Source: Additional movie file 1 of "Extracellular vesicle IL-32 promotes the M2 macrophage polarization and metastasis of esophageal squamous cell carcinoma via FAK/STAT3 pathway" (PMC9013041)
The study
The authors ask whether extracellular vesicles (EVs) released by human esophageal squamous cell carcinoma lines, and the cytokine IL-32 in them, affect macrophages, using cell culture, patient tissue and mouse models.

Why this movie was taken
It follows human monocyte-derived macrophages cultured together with EVs. The macrophages were made from blood monocytes of healthy volunteers, grown with M-CSF for 7 days. The EVs were isolated by ultracentrifugation from the medium of the EC109 line. Blue is Hoechst 33342 (nuclei), red is CellMask Orange (macrophage membrane stain), green is PKH67 (a membrane dye put on the EVs before they were added). Single merged panel, no control panel. The methods say light-sheet microscope, while the figure legend says confocal. 20 frames, about 10 min apart by the printed clock (00:00:00 to 03:09:36). Scale bar 15 µm.

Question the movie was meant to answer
Where is the EV label relative to the macrophages over time, and does this differ between cells?

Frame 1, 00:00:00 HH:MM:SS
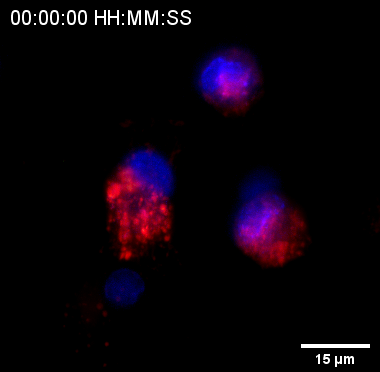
These are human macrophages, phagocytes grown from blood monocytes with M-CSF, which constantly take in their own plasma membrane and surroundings by endocytosis, macropinocytosis and phagocytosis. In other work, tumour EVs bind such cells and then either enter endosomes bound for lysosomes or fuse with a membrane, releasing cargo such as IL-32. The experiment asks where the PKH67 put on EC109 EVs goes, and whether neighbouring macrophages handle it alike. PKH67 reports labelled lipid, not IL-32, and it can also form particles of its own or pass between membranes.

At time zero no PKH67 is detectable on or in any cell, so EV binding has not yet built up to a visible level. The macrophages already differ. One is elongated, its nucleus pushed to one end and its cytoplasm packed with bright CellMask granules. Two are rounder, with finer, weaker CellMask that partly overlies the nucleus, probably because cytoplasm lies above or below it. A fourth nucleus has only sparse CellMask spots nearby, and a faint one abuts a round cell, perhaps out of focus. CellMask sits in granules rather than a clean rim, which suggests that much of the stained surface membrane has already been internalised into endosomes, so CellMask alone will not mark the cell boundary reliably.

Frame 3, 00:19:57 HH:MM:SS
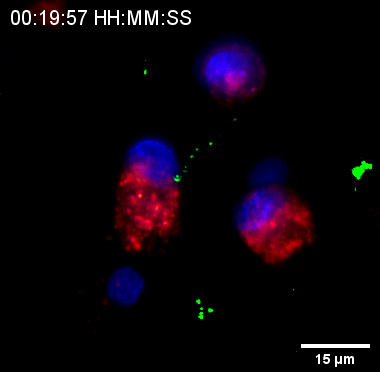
PKH67-labelled material has now reached the macrophages, and the elongated cell is the first with an obvious contact. PKH67 was still absent at about 10 min, then appeared within one interval both beside cells and in cell-free areas. Delivery or settling of the EVs therefore explains the delay better than the slow build-up of binding I suggested earlier. The cell-free clumps measure about 1-5 µm, far larger than single EVs, so they are probably EV aggregates or dye particles; PKH dye without EVs also forms particles, though of 80-400 nm (PMC7293335).

A curved PKH67 structure about 2 µm long sits at the elongated cell's margin, beside its nucleus, with a row of puncta leading some 18 µm toward the upper round cell. It may be material bound at the surface or an early uptake cup. The row could be EVs held along a thin protrusion. Faint CellMask threads did fan about 7 µm from this end of the cell at time zero, but they have gone and no CellMask lies under the row now, so one particle drifting during the scan fits at least as well. A few tiny PKH67 spots overlap CellMask granules, too weakly to show internalisation. The round cells carry no clear PKH67.

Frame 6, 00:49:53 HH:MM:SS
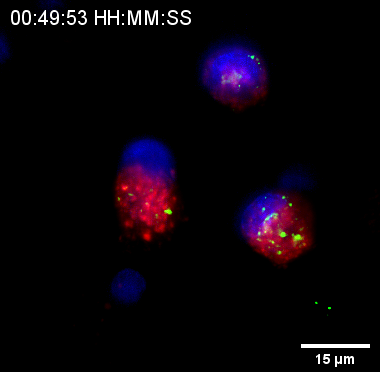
The macrophages are now accumulating PKH67, most likely by endocytosis, and they do so unequally. The lower round cell leads: it had no clear label at about 30 min, carried many puncta by 40 min, and now also has a curved band along its nuclear edge. The upper round cell has gained a fine, growing patch where its CellMask is densest, over the nucleus, plus a few puncta at its rim. That shared site suggests EV lipid is joining internalised membrane, probably as endosomes gather near the nucleus, although a merged view cannot exclude label lying on top of the cell. The elongated cell holds fewer spots despite its many CellMask granules, and the CellMask-poor nucleus has none, so CellMask content does not simply predict uptake.

The cell-free clumps, the row and the curved contact were all gone by 30 min. The early contact was therefore probably transient or drifting material, not demonstrated uptake, and the row gives little support for a protrusion.

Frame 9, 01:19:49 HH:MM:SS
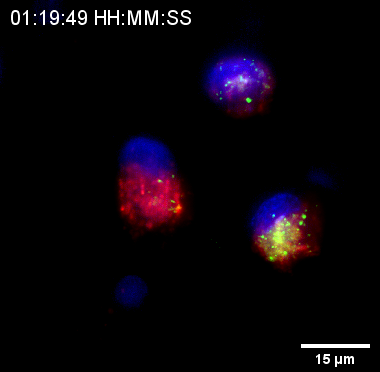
The lower round macrophage is now concentrating EV lipid in one compartment, which is stronger evidence for uptake than scattered spots. The curved band at its nuclear edge was probably the start of this. By about 60 min PKH67 filled in among the puncta there, and it has since become a dense patch against the flattened side of the nucleus, overlapping CellMask, while the far side of the cytoplasm holds only separate puncta. Macrophage endosomes typically travel along microtubules to this perinuclear region, where late endosomes and lysosomes gather. The haze between puncta could be many small endosomes or dye spreading among fusing membranes; it does not show cargo release.

The upper round cell keeps its central patch and gains puncta more modestly. In the elongated cell, large puncta came and went without net accumulation, so its label may be surface-bound or moving out of focus. The CellMask-poor nucleus still has no PKH67, so the cells are diverging further.

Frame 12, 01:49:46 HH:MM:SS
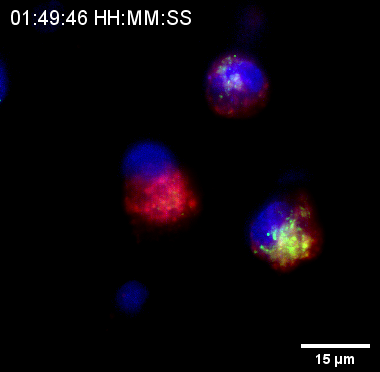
The two round macrophages are now sorting EV lipid into juxtanuclear compartments. In the lower cell, total PKH67 rose about sevenfold between 40 and 100 min and has now stopped climbing, so intake has probably slowed or is balanced by loss. Its nucleus has turned roughly 25-30° about the cell's centre since 80 min, and the PKH67 patch has turned by a similar angle, staying about 5 µm from the nuclear centre and mixed with CellMask. This fits an internal endosome-lysosome cluster near the centrosome, but if the whole cell rolled, surface clumps would turn with it. The patch was most compact at about 90 min, then became more irregular, with short strings along the nuclear edge; these could be tubulating or aligned endosomes, or a changed focal plane.

In the upper cell, label gathered from rim puncta into a patch in an apparent nuclear indentation by 100 min while its total stayed level, which suggests redistribution rather than new uptake. A second cluster toward the margin appears only now, so gathering is not simply progressive.

The elongated cell has lost most discrete puncta but keeps a faint haze in its CellMask-rich centre. Equally bright CellMask had no such haze at time zero, so my "no net accumulation" probably missed slight uptake. The CellMask-poor nucleus remains without label, but it and the nucleus beside the lower cell are dimming and shrinking, probably as they leave the imaged plane.

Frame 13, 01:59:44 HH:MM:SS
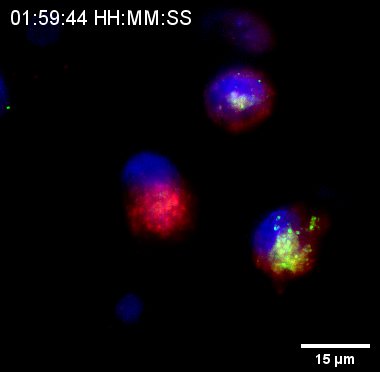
The upper round macrophage now holds its EV lipid in a single compartment. Its central patch and the cluster nearer the margin have given way to one compact PKH67 patch, overlapping CellMask, in the hollow of a nucleus that has turned or reshaped. In macrophages generally, dynein carries internalised compartments along microtubules toward the perinuclear region (PMC5719076), so merging of the two clusters is possible. However, a single patch was already present at about 100 min and the second cluster was seen only in the previous frame, so cell rotation or a changed focal plane could equally align or hide them.

The lower cell keeps its dense juxtanuclear patch with no rise in total label, while a separate group of puncta has become more distinct in a peripheral lobe. These may be freshly bound EVs or endosomes travelling either way; one frame cannot separate them. The strings along its nuclear edge are gone, so they were transient or plane-dependent, weak evidence for tubulation.

The elongated cell keeps only faint haze. The CellMask-positive cell above the upper one, dimly present since about 100 min, has become clear and shows no PKH67, while the nucleus beside the lower cell has almost disappeared. The imaged plane is therefore probably shifting in depth. All cells also moved together by about 2.5 µm, so this is drift, not migration.

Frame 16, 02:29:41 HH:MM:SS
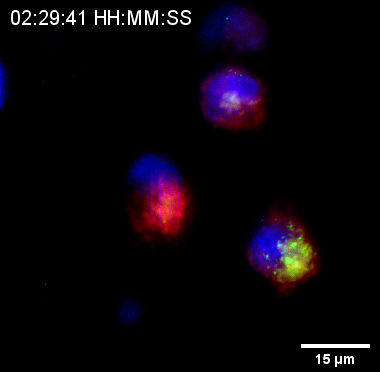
The lower round macrophage is now drawing its EV lipid into one compartment beside the nucleus. The puncta in its peripheral lobe became sparser as the lobe pulled in, and the remaining ones now border the main patch. This fits inward transport better than outward movement, though cell reshaping alone could bring them closer. The label has drawn in slightly rather than spread, its total is no higher than at two hours, and it contains fewer very bright spots. Its overlap with CellMask has been high and nearly constant since about 90 min, so EV lipid probably joined the cell's other endocytosed membrane earlier, with no sign of further mixing now. Puncta over the nucleus keep changing and probably lie above or below it.

The upper cell still has a single patch in its nuclear hollow, which supports gathering there. Its PKH67 fell to about a third within one interval after two hours and has since recovered to nearly two thirds. Dye dilution should not reverse so quickly, so a focus change is more likely. A bright rim clump came and went without visibly feeding the patch.

The elongated cell's central haze is about twice as bright as at two hours. CellMask bleed-through is an unlikely cause, because equally bright CellMask lacked this haze at time zero, but depth changes could mimic slow uptake. The CellMask-poor nucleus remains unlabelled while fading.

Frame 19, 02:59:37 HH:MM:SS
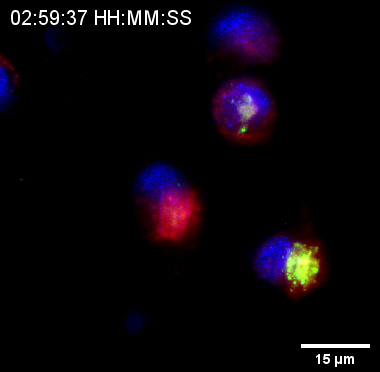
The lower round macrophage has packed its EV lipid into a tight compartment against the flattened nuclear edge. At about 2 h 40 min it carried bright PKH67 clumps over and along the nucleus, with others just outside the cell; by 3 h the nucleus is nearly clear and the patch is the most compact so far, bright and rich in puncta. Inward transport to the endosome-lysosome region probably contributes, but cell rotation or refocusing could also clear the nucleus. Total label remains within the range it has held since about 100 min, so this is mainly redistribution.

Fresh cell-free clumps at about 2 h 40 min show that labelled particles are still arriving. They formed a short chain that touched no cell and had gone by the next frame. This favours the view that the row seen at 20 min was drifting material, not EVs held on a protrusion.

The upper cell's patch is brighter again in its nuclear hollow, further support for a focus effect rather than dye dilution. A rim clump gave way to one near the patch on the other side, but they cannot be linked.

The elongated cell's haze dropped sharply at about 2 h 40 min, then returned without exceeding its earlier level. It therefore holds a little EV lipid in its CellMask-rich centre, but shows no progressive accumulation. The uppermost cell and a cell at the field's edge show CellMask without clear PKH67, so labelling remains uneven.

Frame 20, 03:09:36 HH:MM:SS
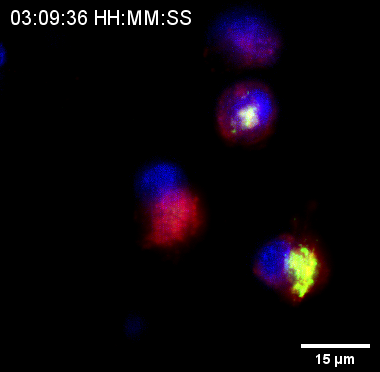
The two round macrophages end the movie with their EV lipid gathered beside the nucleus. In the upper cell, the patch in the nuclear hollow is brighter and more compact, and the bright clump beside it is gone, leaving a smaller one off to the side. The clump may have joined the patch as endosomes converged, but cell rotation or refocusing could do the same over one interval.

In the lower cell, discrete puncta have given way to a lumpy, nearly continuous mass elongated along the nuclear edge. Tighter packing or fusion of endosomes and lysosomes is likely, though near-saturated signal could hide separate puncta. A small PKH67 spot lies by a faint CellMask strand outside this cell, possibly material held on a protrusion.

The elongated cell has lost its spot at the nuclear edge and keeps only haze, and the uppermost cell shows no clear PKH67. Over three hours, labelling therefore differs strongly between neighbours; the movie shows neither IL-32 delivery nor its effects.

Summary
Macrophages internalise membrane and nearby particles, then usually carry the resulting compartments along microtubules toward the perinuclear region (PMC5719076). At time zero, the cells had granular CellMask and no PKH67. Labelled clumps appeared by 20 min, beside cells and in cell-free areas, but were gone by 30 min. By 50 min, the lower round macrophage carried many puncta and the upper one a fine central patch. The lower cell's PKH67 became a dense juxtanuclear mass by 80 min, rose about sevenfold between 40 and 100 min, then fluctuated without a steady rise and became more compact by 3 h. The upper cell's label gathered in a nuclear hollow by about 100 min and settled there from 2 h, with dips that fit focus changes. The elongated macrophage held discrete spots, most at 60-70 min, then from about 110 min mainly a faint, fluctuating haze. Endocytosis followed by inward transport probably explains the round cells, although two nuclei shrinking from view while another cell appeared shows that the imaged plane probably shifted, besides lateral drift and cell rotation.

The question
The movie answers this partly. PKH67 moves from scattered puncta on or in the round macrophages (50 min) to juxtanuclear, CellMask-overlapping patches (110 and 150 min, clearest at 3 h 10 min). In the lower cell, patch and nucleus turned by similar angles, which fits internal label but would also occur if the whole cell rolled. Labelling clearly differs between cells: strong in the lower round cell, weaker in the upper one, and low in the elongated cell. The uppermost cell shows at most an isolated spot, and the CellMask-poor nucleus never gains detectable label, but neither was well in view throughout, so they are weak evidence for non-uptake. What remains open is whether all the label is intracellular, whether it is intact EVs or free dye, and how general the differences are, given few cells, merged signals and no dye-only control. This control matters: PKH67 uptake by recipient cells can follow contaminating protein rather than vesicle content (PMC5699187).

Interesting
1. The elongated macrophage was richest in CellMask granules yet kept little PKH67. Its haze is probably not CellMask bleed-through, since equally bright CellMask had none at time zero. It may have few EV receptors, clear or disperse label quickly, or keep label outside the imaged plane. The difference is clear, its cause unknown. Track fluid dextran and PKH67 together in z-stacks, then stain for candidate receptors.

2. The upper macrophage's patch settled in a nuclear hollow, and the lower one's lies along a flattened nuclear edge. The centrosome may organise both compartments; moderately likely. Label centrosomes and LAMP1, and inhibit dynein or depolymerise microtubules. Nuclear markers would show whether the compartment deforms the nucleus.

3. The elongated macrophage's CellMask lost more than half its granularity as the cell shortened. Its endosomes may be fusing or dispersing, or the cell may be stressed by staining or illumination; low confidence, because the probable depth shift makes defocus a strong alternative. Image z-stacks with endosome and viability markers, with and without EVs and at lower light dose.

